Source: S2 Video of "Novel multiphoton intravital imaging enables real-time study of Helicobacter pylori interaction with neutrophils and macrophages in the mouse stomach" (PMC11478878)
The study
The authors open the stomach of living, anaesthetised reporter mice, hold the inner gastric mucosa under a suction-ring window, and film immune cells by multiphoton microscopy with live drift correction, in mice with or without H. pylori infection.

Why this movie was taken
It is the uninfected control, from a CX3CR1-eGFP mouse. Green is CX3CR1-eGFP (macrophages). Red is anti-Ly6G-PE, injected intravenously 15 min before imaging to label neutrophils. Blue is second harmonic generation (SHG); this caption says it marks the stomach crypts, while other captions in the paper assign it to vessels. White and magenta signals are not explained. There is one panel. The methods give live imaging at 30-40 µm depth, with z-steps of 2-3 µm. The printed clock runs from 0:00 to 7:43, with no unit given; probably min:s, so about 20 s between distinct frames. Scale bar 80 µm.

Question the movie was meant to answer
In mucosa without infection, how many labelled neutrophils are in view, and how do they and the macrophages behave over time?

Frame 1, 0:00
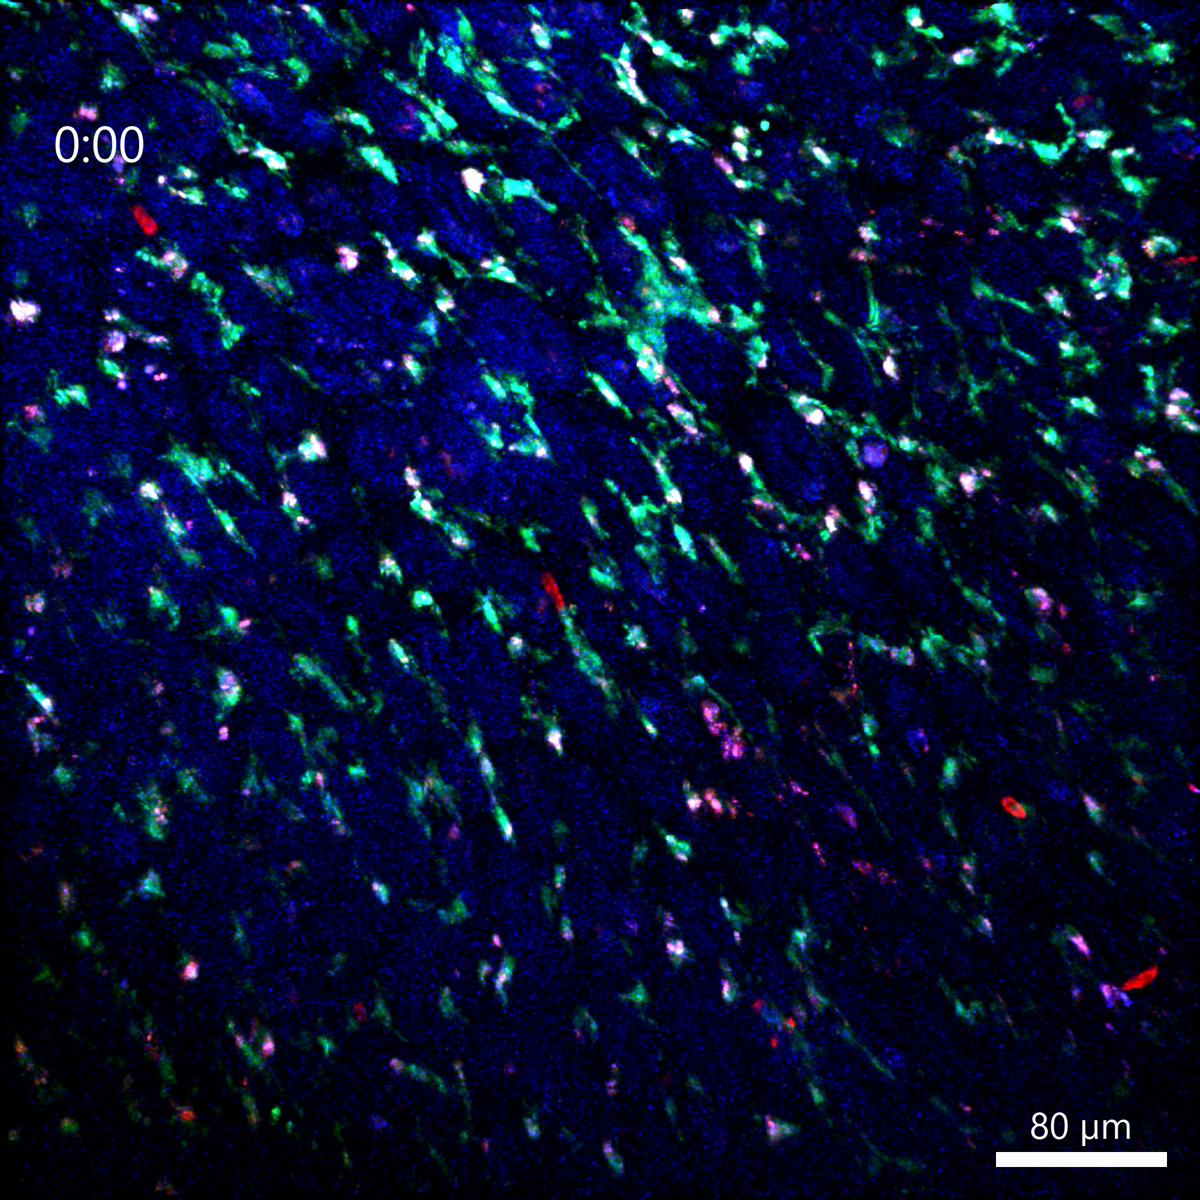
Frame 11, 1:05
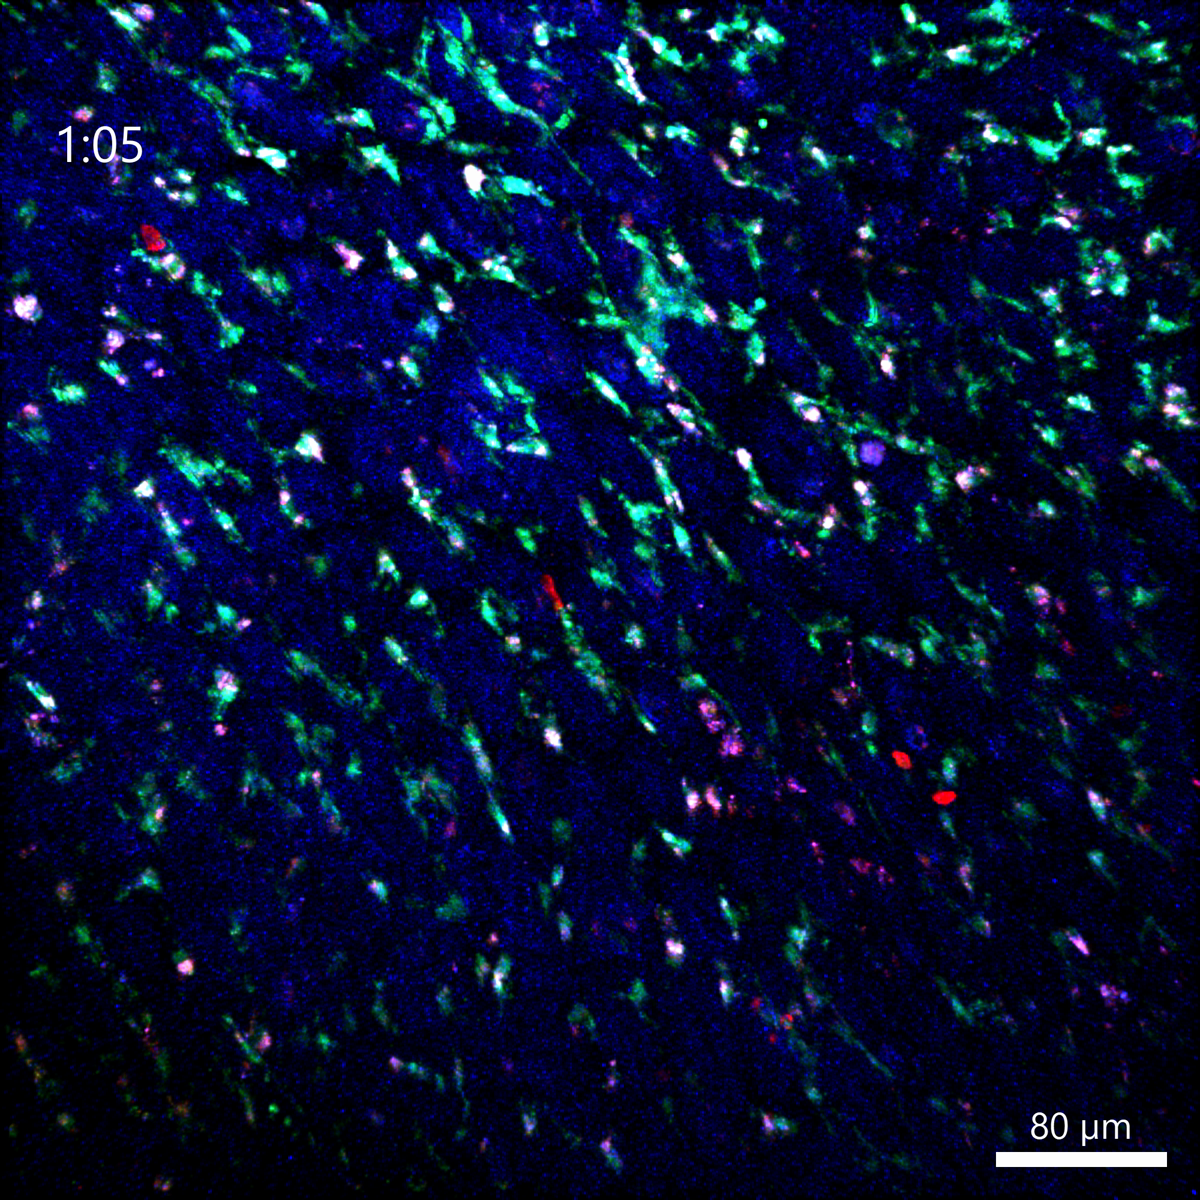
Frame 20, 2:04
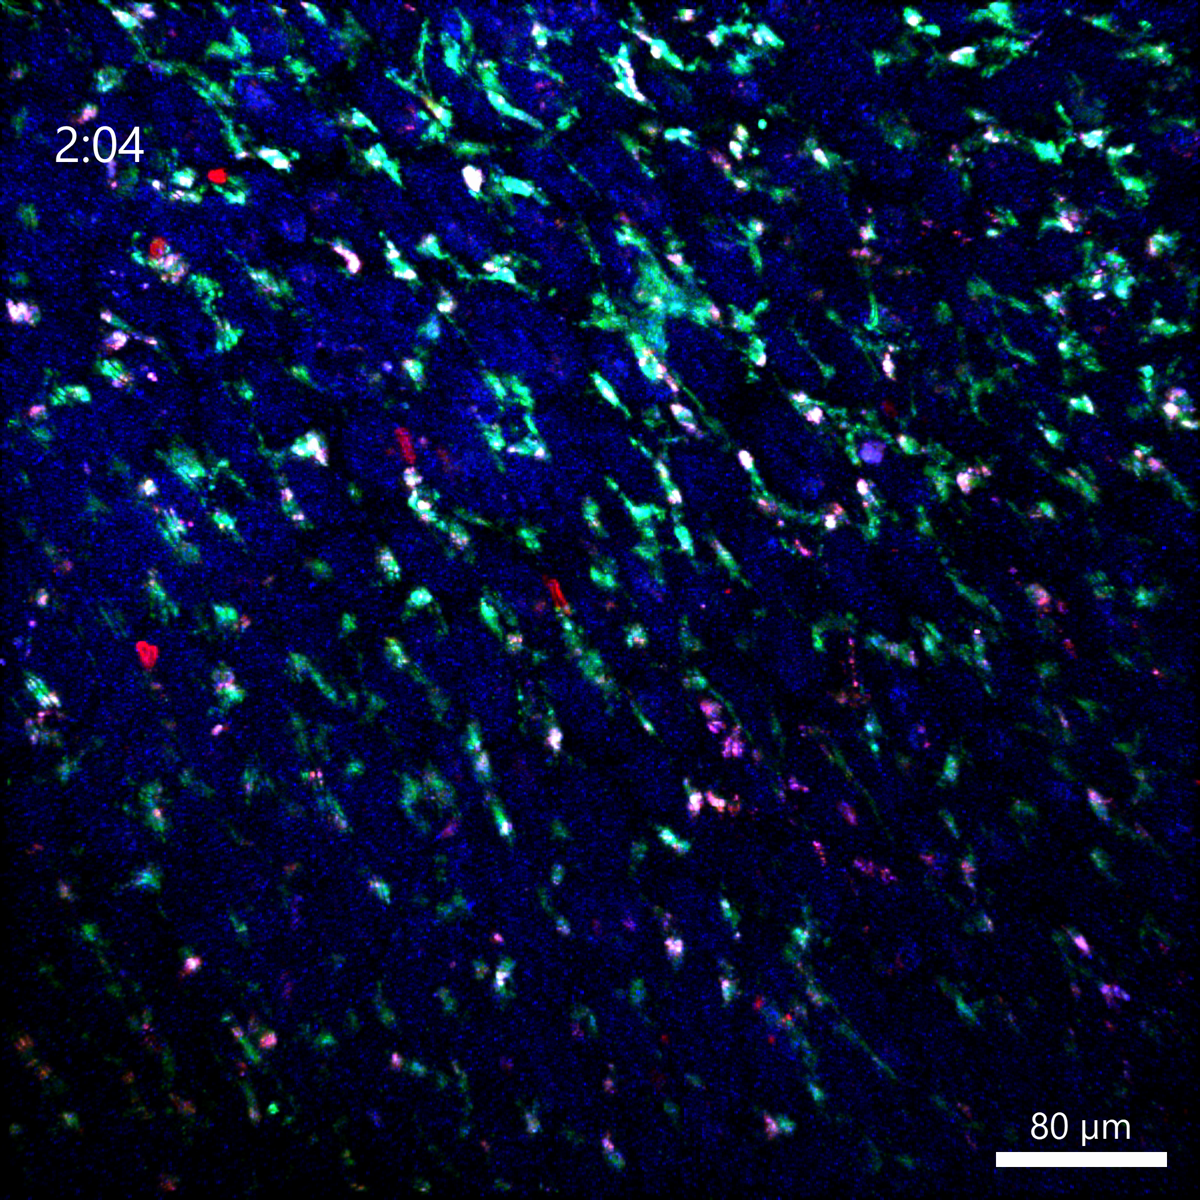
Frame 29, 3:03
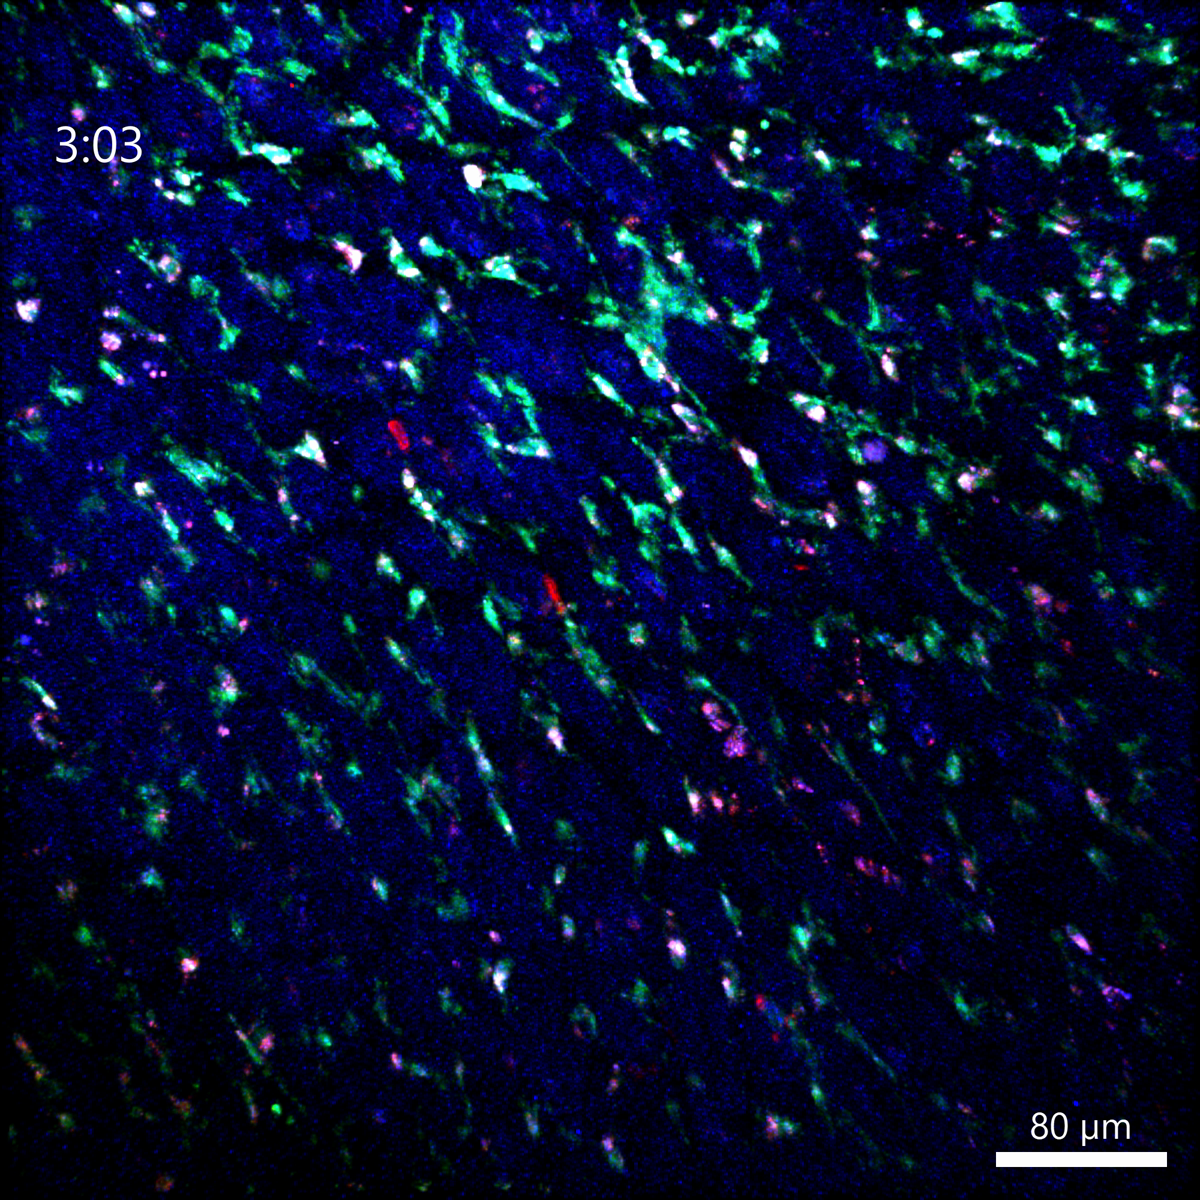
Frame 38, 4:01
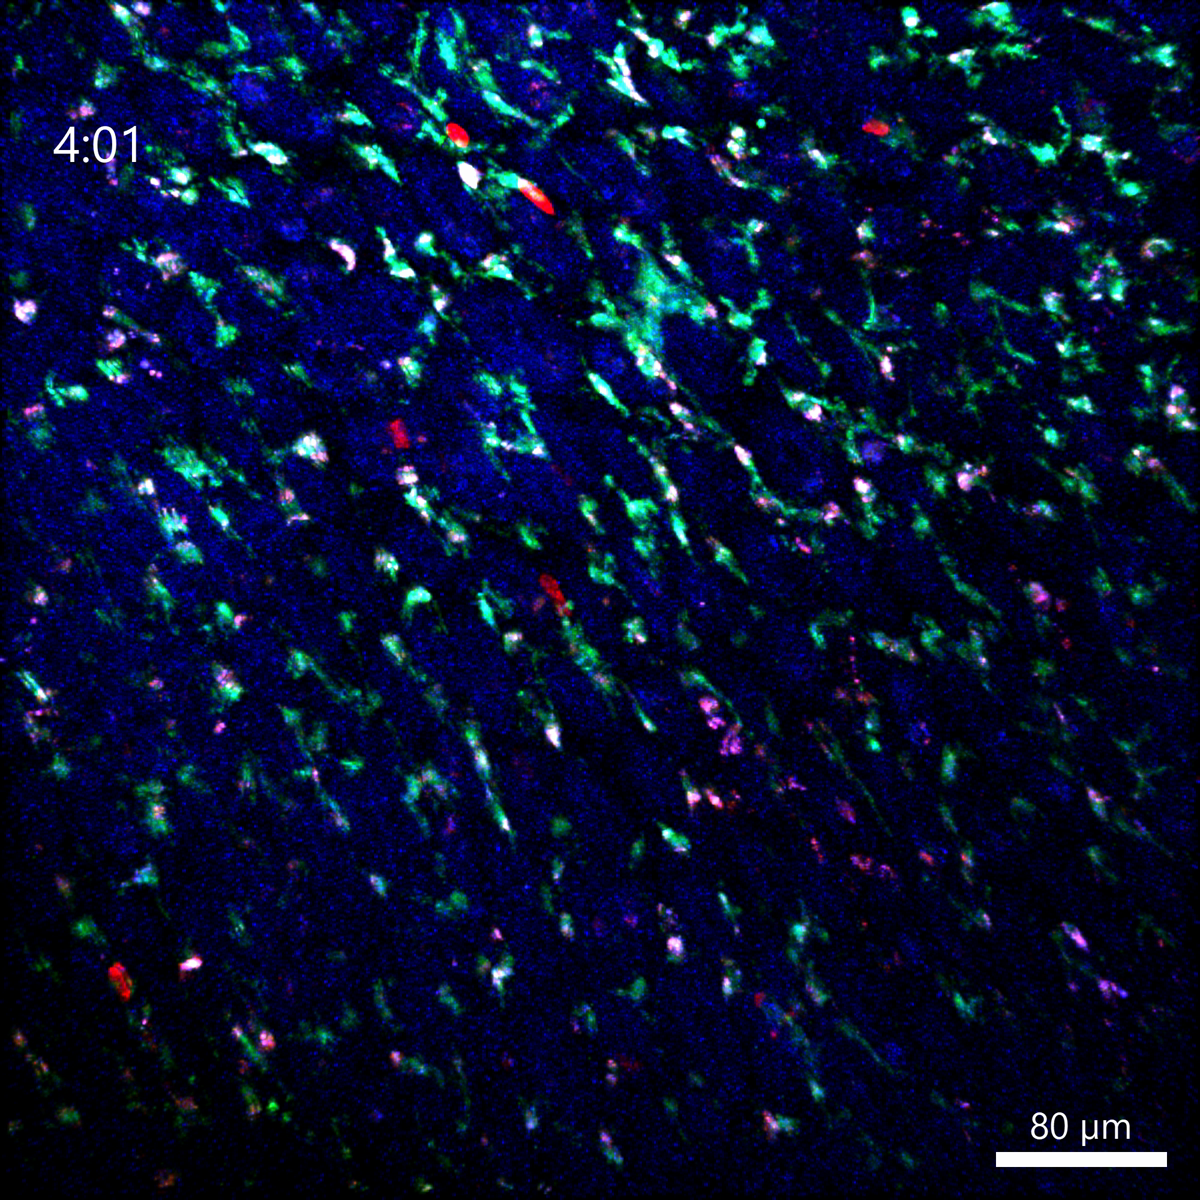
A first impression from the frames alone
Most brief visitors look like paused neutrophils, so the tissue may be full of arrests lasting only seconds. Seen: most Ly6G-labelled cells present at only one distinct time point (about 20 s, if the clock is min:s) are compact, whole and sharply outlined. Only a few are drawn out to 30-40 µm. Known: a scanned stack smears, cuts or misses a cell moving at free capillary speed. Inference: many visitors probably halted for at least as long as it took to scan them, then left within about 20 s. Resting neutrophils would then move by frequent stop-and-go through gastric capillaries, and freely flowing cells would be under-counted. This refines the notes' reading of cells simply carried through by flow.

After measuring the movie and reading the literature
Neat outlines do not prove neutrophils paused
Of 51 single-time-point sightings of neutrophils in one healthy mouse stomach, 45 look compact, but the laser probably crosses each cell in a few hundredths of a second, so this look cannot tell a stop of seconds from a steady slow passage.

The tests that would settle this could not be run: successive z-slices, known slice times, or fast imaging with a plasma dye. What follows separates what this one film shows from what it leaves open.

In the uninfected stomach, a few blood-labelled neutrophils stay for a minute or more, one for the whole film. Most sightings occur in one stack only and are gone about 20 s later. I counted 51, about two per stack; 45 are 20 µm long or less, and typical ones are 12 by 6 µm. The reader described them correctly. Other thresholds give 88-94% compact, and drift or repeated frames do not explain them.

The step from "compact" to "stopped for seconds" does not follow. If a stack has 10 to 20 slices, the beam crosses a 10 µm cell in about 18-35 ms. A cell moving steadily at 100 µm/s shifts only 2-4 µm in that time and still looks whole. That apparent size depends on scan speed and direction is published for red cells (PMC6610068). Passing cells could also supply the numbers: assumed blood counts give 0.3-6.5 captures per stack, against 2.1 seen, a loose check.

Some measurements go against plain flow. In the infected 6-week movie, 24 of 92 single-frame objects are flat slivers, in about 20 groups, as expected when cells move during the scan. In this film only 4 of 124 are flat, and larger objects are as often tall (11) as wide (10). So fast flow leaves little trace here. That fits slow passage or stops, or simply a beam that advances faster over a field almost five times larger. The infected movie differs in label, tissue state and depth, and 32 of its single-frame objects are compact too, so it is a contrast, not a control. Shape simulations did not choose between moving and still cells.

The film does give an upper limit: if visits follow one exponential, mean stay is below about 9 s. It gives no lower limit. Five close pairs of sightings suggest reused spots, but cells confined to vessels could do this by chance (p=0.11).

The source figures that show this experiment or its labels (Figs 3, 5) and the text searched do not address brief visits. The nearest paper opened reports seconds-long stalls in brain capillaries (PMC10495839); kidney neutrophils rest for minutes without inflammation (PMC10909409). Only the organ would be new. I put slow passage without stops at about 55% and stops of seconds at about 35%.

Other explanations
1. Stops of about 1-10 s (the reader's reading), about 35%. For: 45/51 compact; few flow-distorted shapes in S2; mean dwell below about 9 s is allowed. Against: no dwell of seconds is measured; the still-cell shape model also fits badly (KS p about 1e-3 to 1e-4), though all models borrowed shapes from crawling cells.
2. Crawlers that leave view between stacks, about 5%. Linking at 30 µm still leaves 49 singles; control speeds in Fig 3D end near 1.5 µm/s.
3. Cells moving along z in vessels seen end-on: a version of either reading, could give round outlines and repeated spots; untestable without slices.
4. Drift or repeated frames: excluded as main cause.
5. Flow flattening in S2: not supported. Horizontal transients 16/44 v 2/22 stayers (p=0.02) is undone by repeat views of few stayers, by GFP objects at 44/161 and by the balanced 10 wide v 11 tall.

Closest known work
Nearest: PMC10495839 (passages read), fast imaging of brain capillaries: most stalls last under 8 s and slow methods miss them. Same kind of event; differs in organ, and cells were not labelled as neutrophils. What would be new is neutrophils in resting stomach, but this film does not show the stops.
PMC10909409 (passages read): anti-Ly6G neutrophils arrest in uninflamed kidney glomeruli for about 3.5 min. Same resting-state arrest; much longer, other organ.
PMC6610068 (passages read): apparent blood-cell size depends on scan speed and direction. Same imaging principle; red cells in brain.
PMC9802210 (passages read): injured colon; no resting dwell in the passages seen.
PMC4192594 (search abstract only): neutrophils crawling in skin capillaries in infection.

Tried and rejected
Core-to-rim brightness as a sign of single-slice capture: 1.00 v 1.04, uninformative with saturation. Same-stack pairs as repeat captures: 6 v 2.7 within 60 µm (p=0.044), 4 v 1.5 within 40 µm (p=0.06), 1 v 0.5 within 20 µm (p=0.42); weak. Native pixel size from spectra: no clear peak. Band-wise tissue shear: 0.82 v 0.32 px, no use for single cells. Broader S2 sliver search: 30 elongated small objects, 8 horizontal, many specks or pieces of the anchored cell. Speed simulations: one fit acceptable (10 slices, 800 µm/s, KS p=0.27) among many tried, so not used. S4 slivers were first counted as 24; several may be one cell or fragments, so about 20 groups.

